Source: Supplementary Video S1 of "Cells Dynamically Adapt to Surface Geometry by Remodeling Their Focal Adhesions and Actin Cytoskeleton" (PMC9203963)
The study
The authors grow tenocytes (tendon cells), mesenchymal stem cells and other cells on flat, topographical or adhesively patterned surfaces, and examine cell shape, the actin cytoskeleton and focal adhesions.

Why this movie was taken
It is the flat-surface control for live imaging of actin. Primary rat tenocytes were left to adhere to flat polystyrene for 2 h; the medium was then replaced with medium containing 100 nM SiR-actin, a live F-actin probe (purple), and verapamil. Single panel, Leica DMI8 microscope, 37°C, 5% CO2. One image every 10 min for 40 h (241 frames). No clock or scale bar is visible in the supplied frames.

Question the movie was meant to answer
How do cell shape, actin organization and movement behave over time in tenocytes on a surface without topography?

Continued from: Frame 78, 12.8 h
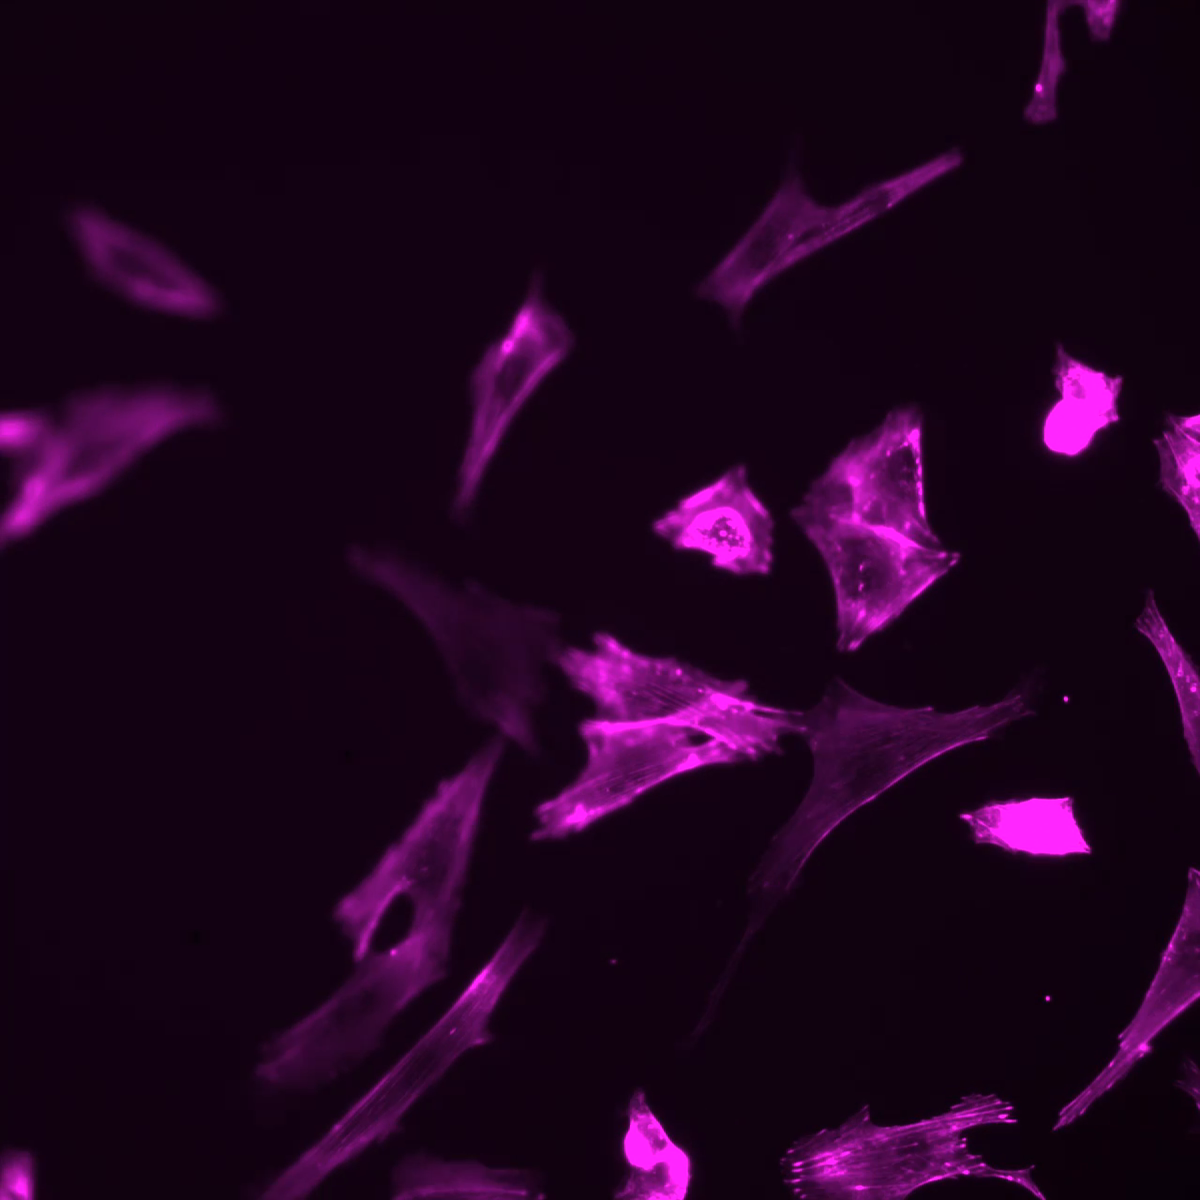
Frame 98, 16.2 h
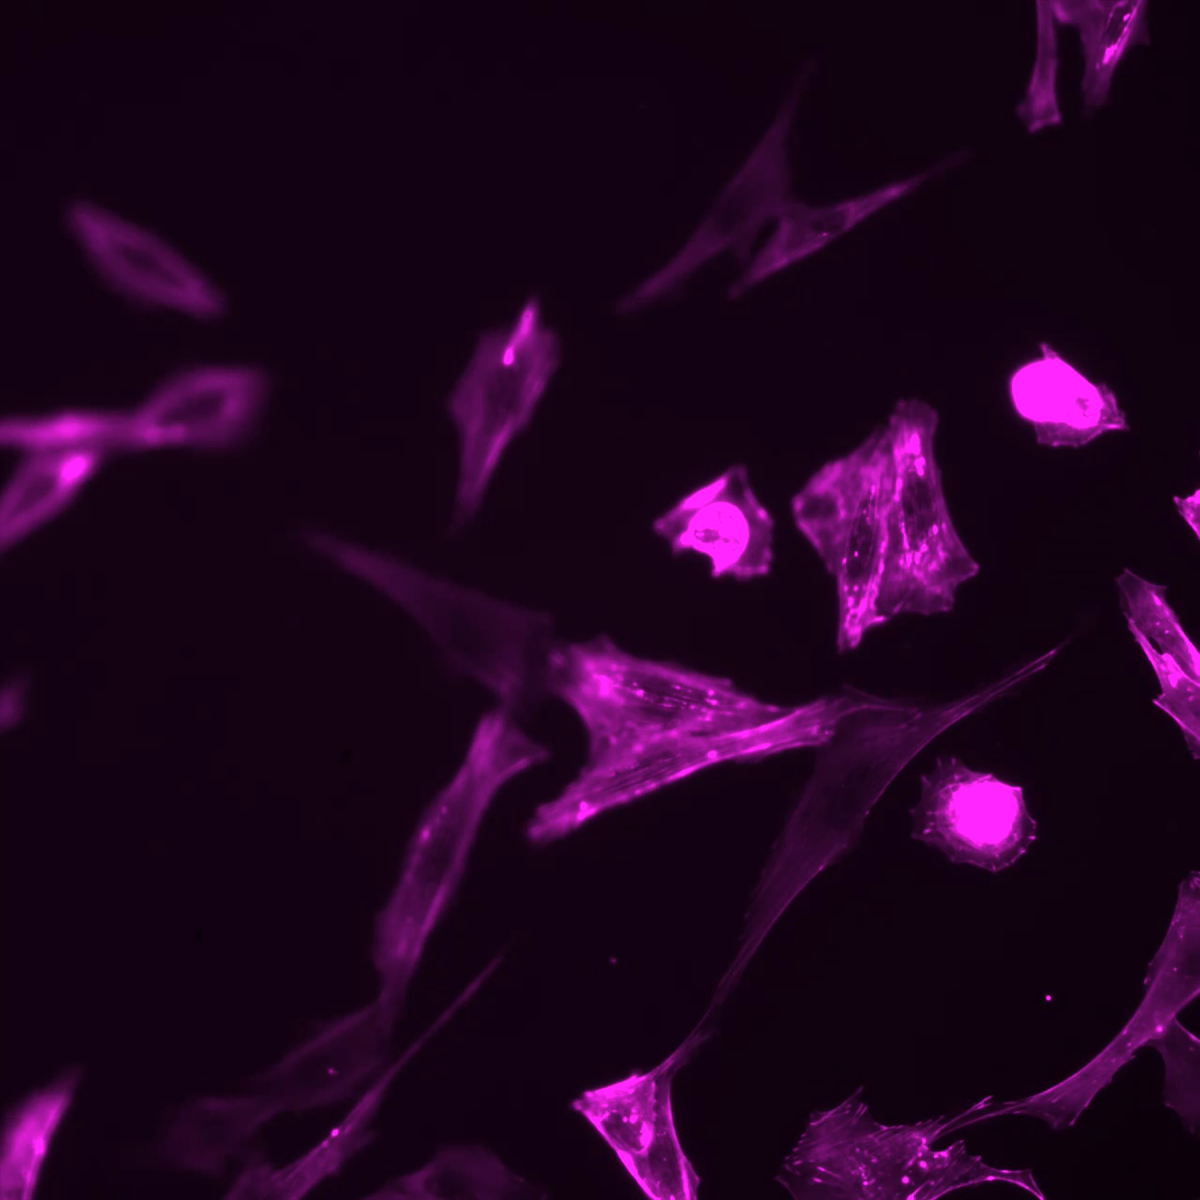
Mitosis again erases tenocyte shape, and daughters repolarize within about two hours. A left-edge cell, a right-edge spindle and the lower cell of the touching pair at lower left round up around 14.0 to 14.5 h; each is two cells by 15.0 h, and daughters flatten or taper by 16.2 h.

The bright polygon, which is the early spindle, behaves differently. It is a sphere by 13.3 h, stretches to nearly twice as long as wide by 14.7 h, then becomes compact again and respreads as one cell with a spiky lamella all round, so its rebuilt axis did not last. The stretching resembles anaphase elongation, but no clear waist appears, unlike in its dividing neighbours. Failed cytokinesis is possible, since SiR-actin binds and can stabilize filaments, but detachment without mitosis also fits; saturation hides nuclei. At upper right, the sphere and its flat partner stay distinct, and the partner pulls back part of its margin by 15.3 h, so one cell spreads only intermittently while the other fails to spread at all.

The puncta-bearing sisters part at 13.3 h, then close the gap and lie side by side with roughly parallel bundles, so contact probably supplies local alignment that the surface lacks. The unpolarized cell stays put as its perinuclear signal intensifies.

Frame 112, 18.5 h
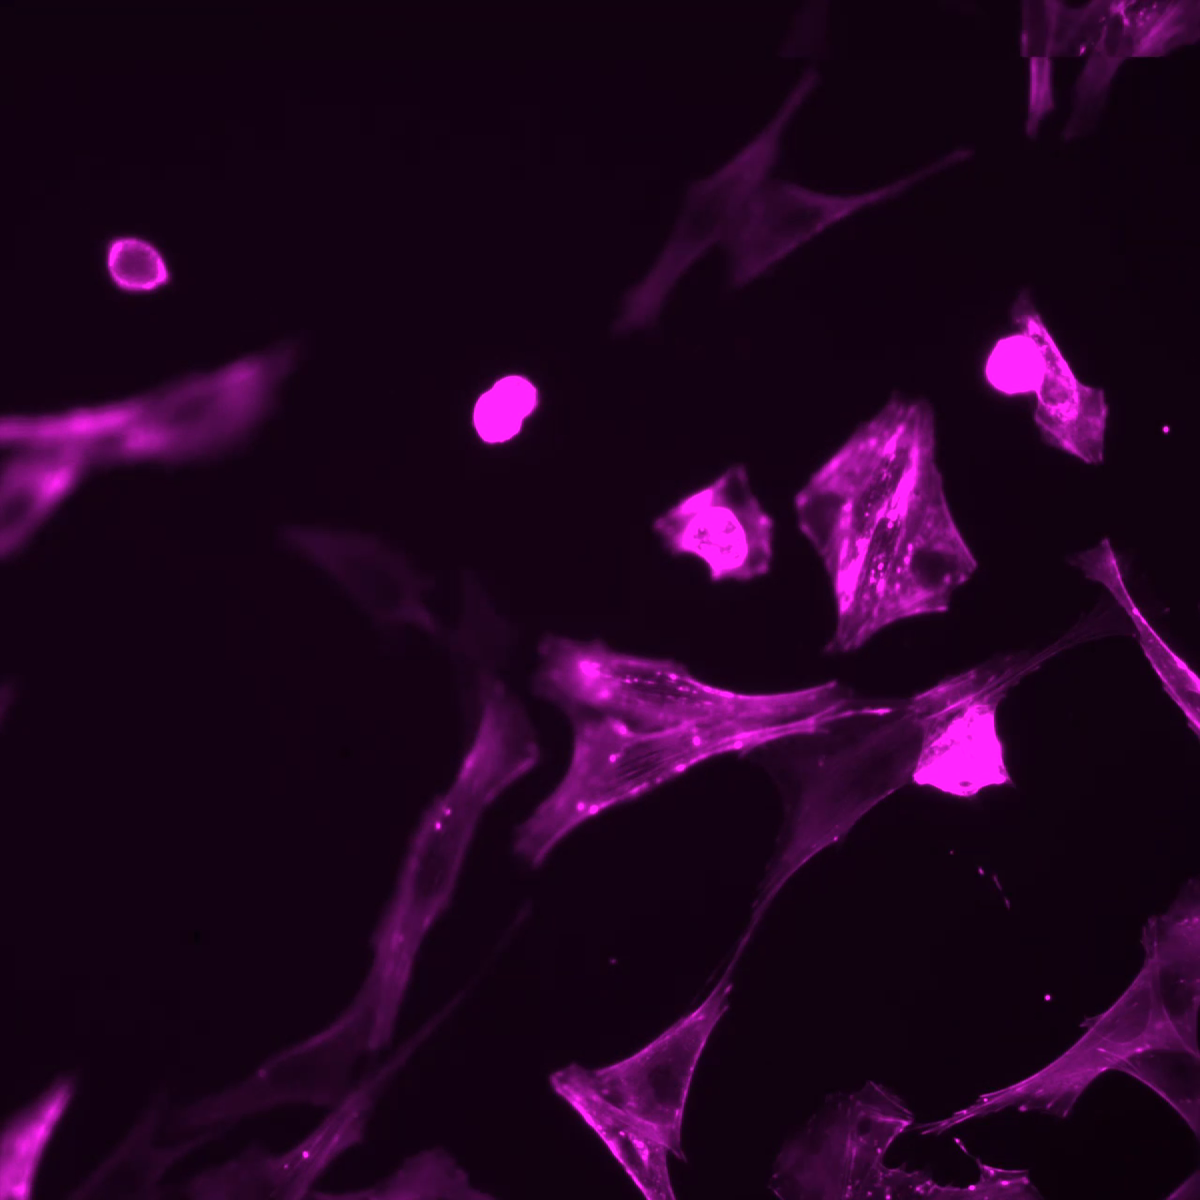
Mitosis keeps interrupting polarity, and the switch is fast. The pale spindle left of the central cells is still spread at 16.7 h, a rimmed sphere at 17.0 h and two small cells at 17.3 h, and its faint daughters are spreading by 17.7 h. The upper central spindle holds its shape until 18.0 h, then within 10 minutes is a saturated, rounded body, and its outline is becoming two-lobed, probably dividing. The upper-left spindle has only just rounded, so mitotic entry remains a guess.

At upper right, a persistent sphere sits beside a flat cell that spreads and then elongates. The two behave independently, as expected of separate cells, though the sphere may be dying.

The spiky respread cell makes contact with its pale neighbour from about 17 h, elongates against it by 18.2 h, then shortens abruptly toward it. Puncta left along the vacated side are probably membrane and actin torn off at strong adhesions, so this looks like retraction of one end rather than rounding.

The side-by-side sisters keep their joint position while their bundles thicken and align, suggesting shared tension. The unpolarized cell stays put.

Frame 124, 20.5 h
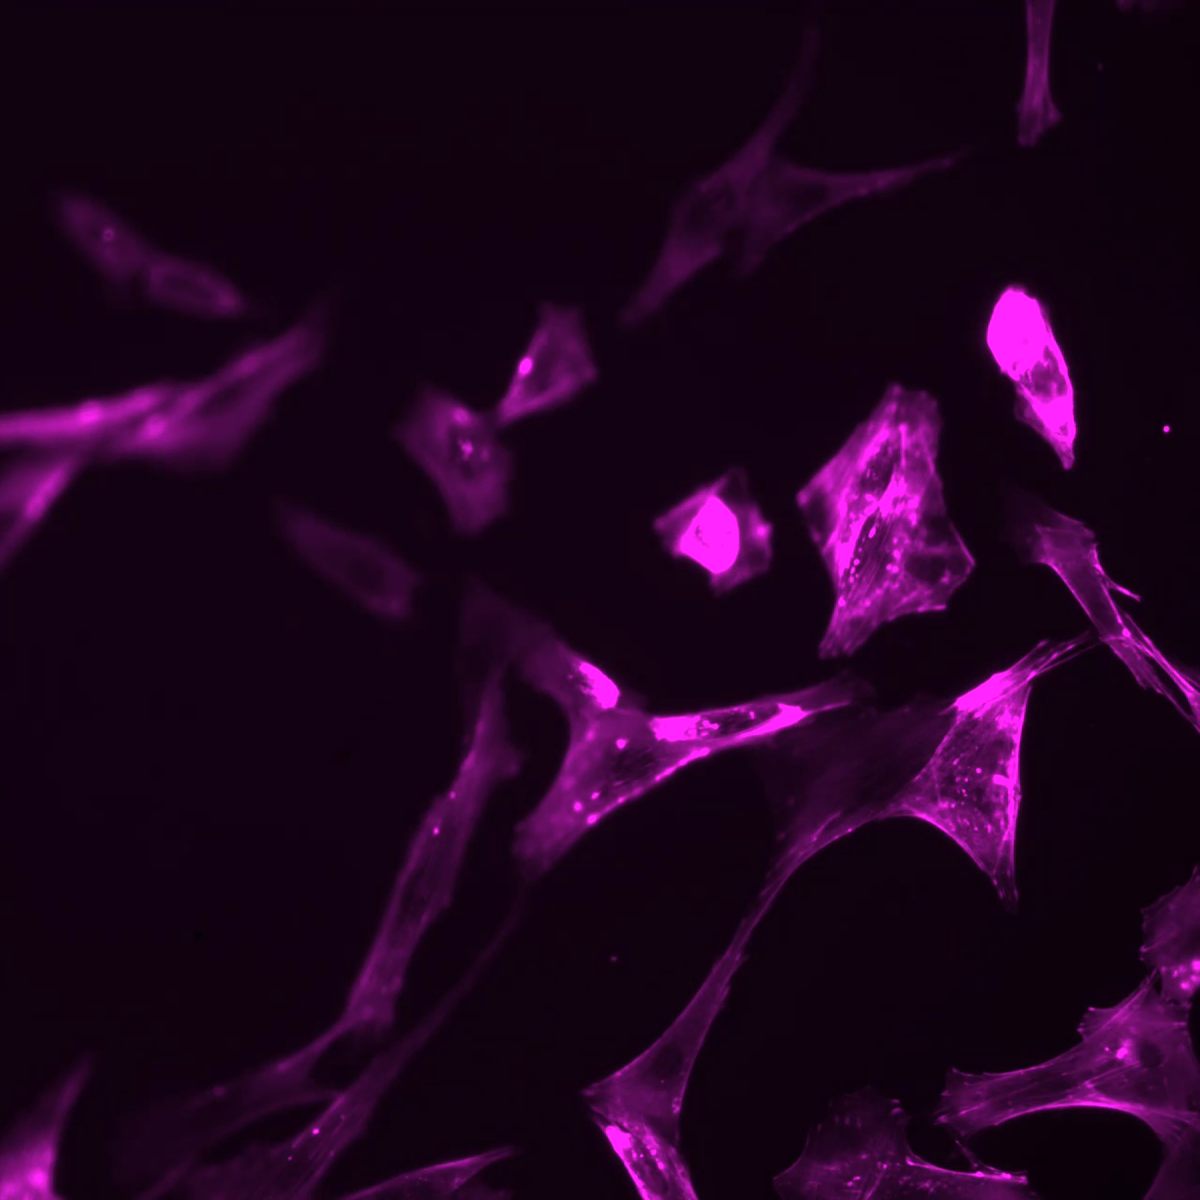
Mitosis dominates again, and neighbours shape how daughters regain form. The upper-left and upper central cells are each two cells by 18.8 h, confirming the suspected divisions; the upper-left daughters soon form faint spindles roughly end to end. A lower-right cell contracts into a saturated body by 19.0 h, is two-lobed at 19.3 h and then respreads, probably as two daughters. The upper part of the central pair condenses into an elongated body by 19.0 h and splits by 19.5 h. One daughter then stretches along the adjoining cell's arm, so that cell's edge probably supplies an axis the plastic lacks. Its sister instead extends away from that cell along a different line, so contact guides this pair unequally.

The spiky cell respreads by 20.5 h into a taut triangle with concave edges, reaching back over the side it vacated; the withdrawn side was therefore not a committed rear.

The sphere at upper right lengthens and gains a pointed end against its flat partner, which weakens the death reading. The puncta-bearing sisters and the unpolarized cell stay put.

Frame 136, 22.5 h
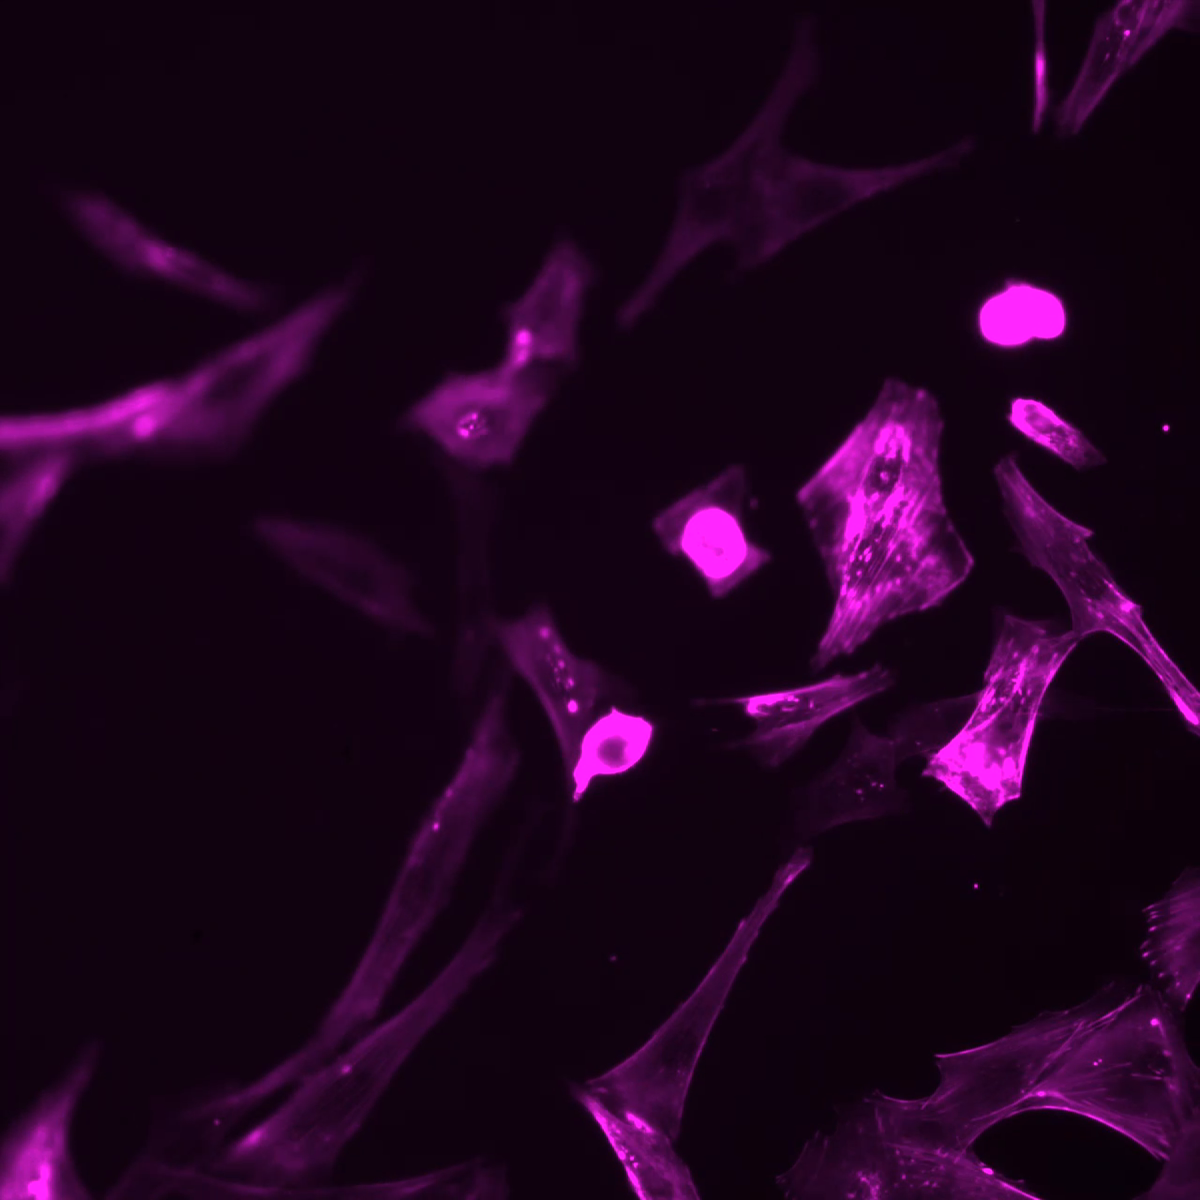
Three more tenocytes abandon their spread shapes, exposing how much their neighbours depend on them. The pale cell beside the taut triangle is a broad sheet at 21.5 h, a dim sphere at 21.7 h and two lobes at 22.2 h; faint spreading patches at 22.5 h suggest two daughters, so mitosis fits best. The triangle had already pulled back its side facing this cell by 21.2 h. After the rounding its tip tears from the spindle above, leaving a trail of puncta, and the cell becomes a block with F-actin packed at its lower end, consistent with redistributed tension.

The central three-armed cell contracts after 22.3 h into a bright-rimmed body with a tail, probably entering mitosis. The two daughters beside it remain elongated, so an axis gained through contact outlasts its guide at least briefly.

At upper right, the flat partner rounds up beside the sphere by 20.8 h. A small elongated cell emerges beneath them from 21.5 h and separates by 22.3 h, while the saturated remainder is still two-lobed. Three bodies now seem to stand where two cells were, so the partner has probably divided, though saturation hides nuclei. The puncta-bearing sisters and the unpolarized cell stay put.

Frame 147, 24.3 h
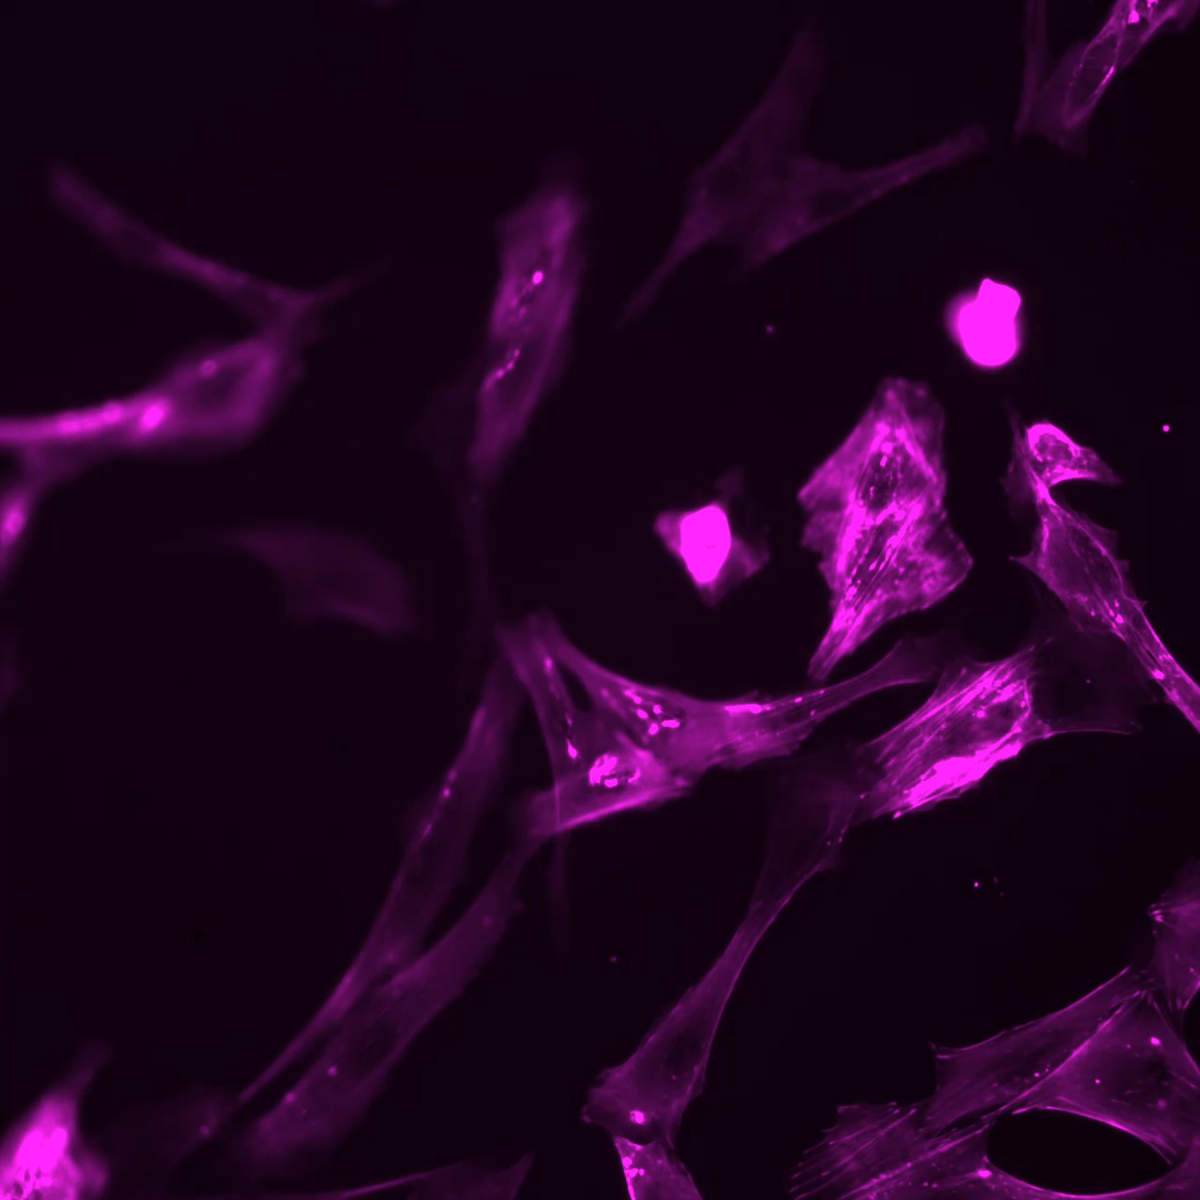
The central cell's suspected mitosis is confirmed, and its daughters re-enter a contact network instead of spreading alone. The rimmed body becomes lobed by 22.8 h. By 23.2 h two puncta-rich bodies are flattening, and by 24.3 h they form a nearly continuous sheet with the elongated cells on either side. Both inherit bright puncta, probably F-actin clusters or probe in endosomes.

The block-shaped former triangle rebuilds its axis without dividing. It stretches obliquely by 23.2 h, withdraws its upper end from the neighbouring spindle between 23.3 and 23.7 h, then fills with parallel bundles along its new long axis. Lost adhesion at one end, with tension borne by those remaining, would explain this.

At upper left, the joined daughters straighten into one spindle outline; end-to-end overlap or fusion could both produce this. The small upper-right cell reaches and touches the spindle below, but the saturated mass stays rounded. The unpolarized cell's thin margin shrinks around its bright centre, suggesting weakening spread, while the puncta-bearing sisters stay put.

